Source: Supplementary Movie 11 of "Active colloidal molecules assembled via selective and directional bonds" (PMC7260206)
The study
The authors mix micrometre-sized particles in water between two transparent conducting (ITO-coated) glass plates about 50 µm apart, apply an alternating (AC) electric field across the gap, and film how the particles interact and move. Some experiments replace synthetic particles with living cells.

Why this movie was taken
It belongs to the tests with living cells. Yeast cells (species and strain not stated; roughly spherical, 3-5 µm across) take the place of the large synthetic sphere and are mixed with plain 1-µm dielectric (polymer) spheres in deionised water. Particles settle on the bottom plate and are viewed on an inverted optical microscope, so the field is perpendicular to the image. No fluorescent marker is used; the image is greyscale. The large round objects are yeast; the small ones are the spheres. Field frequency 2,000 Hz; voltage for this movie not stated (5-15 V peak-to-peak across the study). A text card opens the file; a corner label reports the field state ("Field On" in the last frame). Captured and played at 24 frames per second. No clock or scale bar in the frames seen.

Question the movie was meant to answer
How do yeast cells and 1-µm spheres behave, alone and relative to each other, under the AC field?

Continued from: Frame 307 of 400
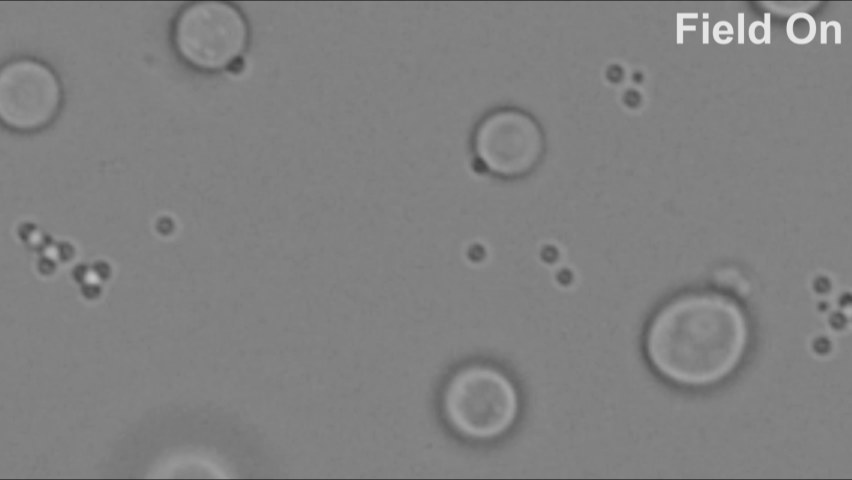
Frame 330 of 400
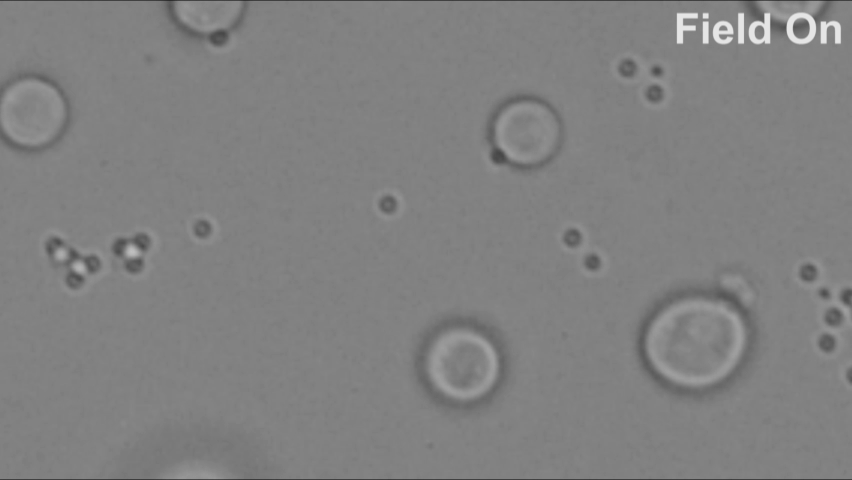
The upper yeast-sphere pair remains the better case for propulsion. It runs about 1.7 µm cell first in just under 1 s, while the bare cell beside it moves about 1 µm nearly the opposite way. Its sphere swings 20-25° around the rim, bringing the axis closer to the path.

The lower pair covers only about 1.1 µm, within about 10° of its axis, its sphere swinging roughly 15° and back. The two loose spheres below travel about 1.6 µm almost parallel to it, so flow alone could account for that run. The sphere-free cell beneath steadily covers about 2.3 µm in another direction, outpacing the lower pair: a visible bound sphere is not needed for sustained motion. A hidden sphere, uneven wall or local electrode flow could drive it.

The third loose sphere escapes by over 5 µm, too fast and directed for Brownian motion alone, which I had offered as one cause of the breakup. The docked unit stays attached to the cluster I had called symmetrical. The other compact cluster, now free of its extra sphere, runs about 2.6 µm past it toward that sphere without merging.

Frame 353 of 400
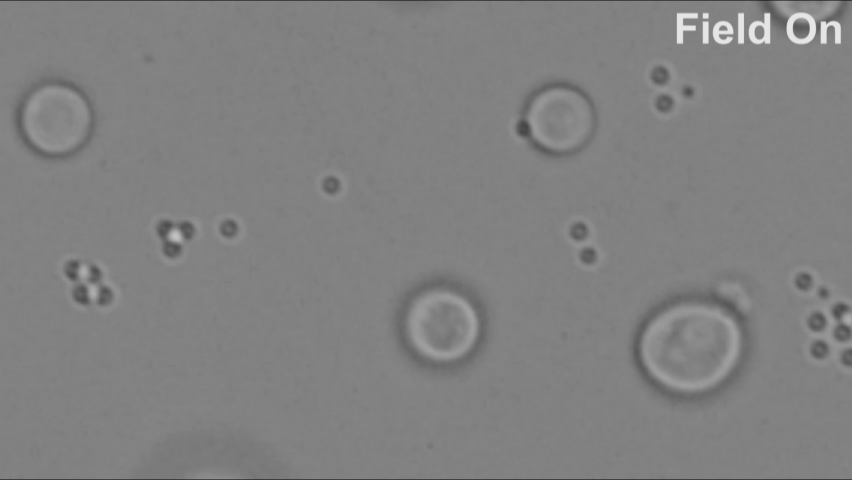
The lower yeast-sphere pair now gives its clearest sign of propulsion. It runs about 1.9 µm cell first in just under 1 s, along the mean sphere-to-cell axis, as its sphere swings roughly 25° around the rim in two bouts. The two loose spheres below rotate about each other but shift only about 0.3 µm. My earlier suggestion that flow alone could carry this pair is therefore weakened, although the loose trio ahead moves about 1.5 µm partly the same way, perhaps pushed by the pair.

The upper pair swims out of view cell first, its sphere still trailing. The sphere-free cell below again covers about 2.3 µm, so motion without a visible partner persists, probably from a hidden sphere, an uneven wall or local flow.

The docked sphere cluster folds from a bent chain into a compact block of four with two bright spots, probably lifted spheres bridging them. Its links can evidently pivot without breaking. The other compact cluster leaves it, travelling about 2.4 µm and closing on the single sphere that used to follow it; the bare cell drifts about 1.3 µm roughly alongside, so flow may carry both.

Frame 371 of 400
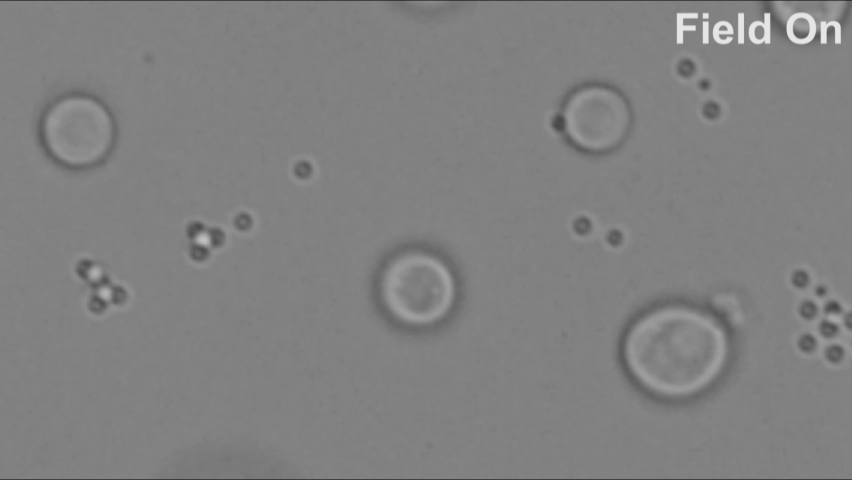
The lower yeast-sphere pair keeps propelling cell first, about 1.9 µm in 0.75 s and within roughly 10-15° of its axis, fastest in the first quarter-second. Its sphere swings only slightly around the rim. The oval cell moves about 0.75 µm the opposite way with its attachment trailing, so one shared drift cannot carry both. The trio ahead, two spheres with a smaller body between them, moves 1-2.5 µm mostly along the pair's heading and opens out, probably pushed by the cell through repulsion or flow.

The sphere-free cell below is faster still, about 2.3 µm at roughly 120° to the pair's heading. Speed alone therefore cannot identify sphere-driven propulsion; the lower pair's better evidence is its consistent polarity.

The two loose spheres below the pair rotate about 70° early, then partly back, while separating from 1.4 to 1.9 µm, again without touching. The docked cluster reopens from its block of four into a bent form, so that compact shape was only transient; both bright spots persist, supporting flexible links bridged by lifted spheres.

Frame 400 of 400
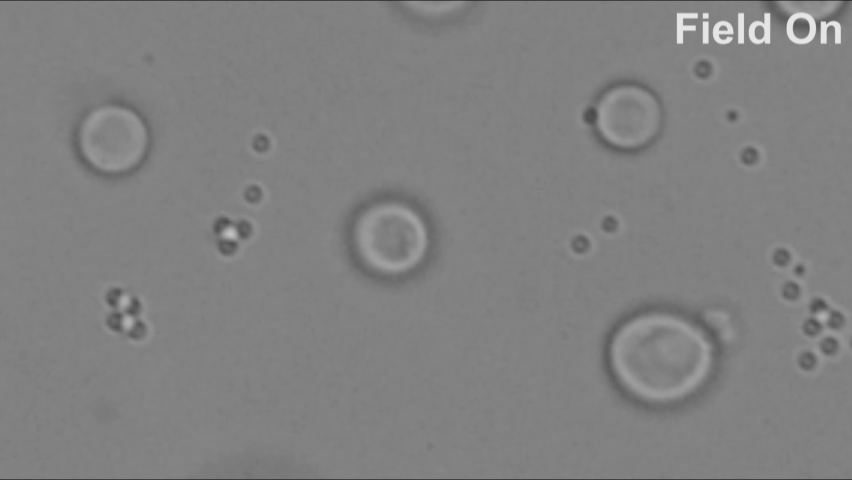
The bound sphere still appears to steer the remaining yeast-sphere pair, which runs about 1.7 µm cell first in 1.2 s. As its sphere swings 10° around the rim and then about 15° back, the path bends the same way. The oval cell again moves opposite, by about 0.9 µm with its attachment trailing.

Propulsion does not require a visible partner, however: the sphere-free cell covers about 3 µm almost straight, and the bare cell on the far side about 2 µm, nearly parallel to the pair. An uneven wall, a hidden sphere or local electrode flow probably drives them.

The trio ahead of the pair stretches from about 2.5 to 5.1 µm, and its small middle body abruptly switches to the outer sphere without touching. The sphere that escaped earlier reaches the compact cluster's extra sphere and holds off at about 2.5 µm. The cluster of four refolds into its block, so I was wrong to call that shape merely transient; it alternates with the bent form.

The movie ends with the field on, leaving the contacts' dependence on the field, and the cells' viability, untested in these frames.

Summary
Each yeast cell is a large, mainly passive body, its wall and membrane polarised by the field. Small polymer spheres probably attach low on the wall through vertical dipole attraction, unbalancing electrode flow. From the first view at about 3.4 s, two cells each carried one sphere. The upper pair ran cell first throughout at about 1–2.5 µm/s, leaving view by about 14.5 s. The lower crept sphere first for about 2 s, slid sideways, then ran cell first from about 6.5 s to the end, with veers and a brief stall. Lengths are scaled on the apparent 1-µm sphere and may be up to a quarter too large. The spheres stayed bound; the upper cell's granules turned with its sphere. A third, oval cell travelled with its two-lobed attachment trailing and reversed course as it rotated. Spheres alone formed loose, contactless trios that opened and closed, and tight bright-centred clusters, probably three under one lifted sphere, that docked, pivoted and separated. Cells kept apart. Some cells without a visible sphere also travelled, so flow, hidden partners or uneven walls contributed. Growth played no visible part.

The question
The movie answers it partly. Under the field, yeast bind single spheres persistently, and the upper pair's path turns with its sphere (frames 157–280). Until about frame 240 nearby clusters drifted partly with it; from frame 250 the pair ran across or against its neighbours, which favours propulsion. The lower pair's early sphere-first motion (frames 82–130) is unexplained. Spheres alone attract without touching or pack into clusters. Cells alone are less clear: the visibly sphere-free lower cell covers roughly 10 µm almost straight between frames 307 and 400, outpacing the pair. A visible sphere is therefore unnecessary for motion, though it probably guides polarity. No field-off frames were seen here. In the paper's companion movie of 4- and 1-µm polymer spheres at 600 Hz, spheres join the large ones only once the field is on, and the pairs then run large sphere first, faster than bare ones; yeast were not tested that way.

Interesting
First, the sphere-free lower cell moves fast and persistently. An uneven wall, such as bud scars, or a hidden sphere could make it asymmetric; local flow is another possibility. Low confidence. Stain scars with wheat germ agglutinin, use fluorescent spheres, map flow with tracers, and switch the field off.

Second, the upper pair's sphere moves roughly 80° around the visible rim between frames 157 and 250, and granules inside the cell turn about 70° the same way. The cell therefore probably rotates with the sphere locked to its wall rather than letting it slide; granules can also move in the cytoplasm, so confidence is moderate. Track a fluorescent wall landmark beside the sphere, and compare mannan mutants.

Third, the oval cell's long axis, interior and two-lobed attachment turn together by about 160° (frames 82 to 400), and its travel swings round with them, attachment trailing. The attachment could be raised spheres, debris or even a small bud, making the cell's own shape propulsive. High confidence that it trails and turns with the cell; low on identity. Focus through it, stain with calcofluor, and compare budded with unbudded cells without spheres.

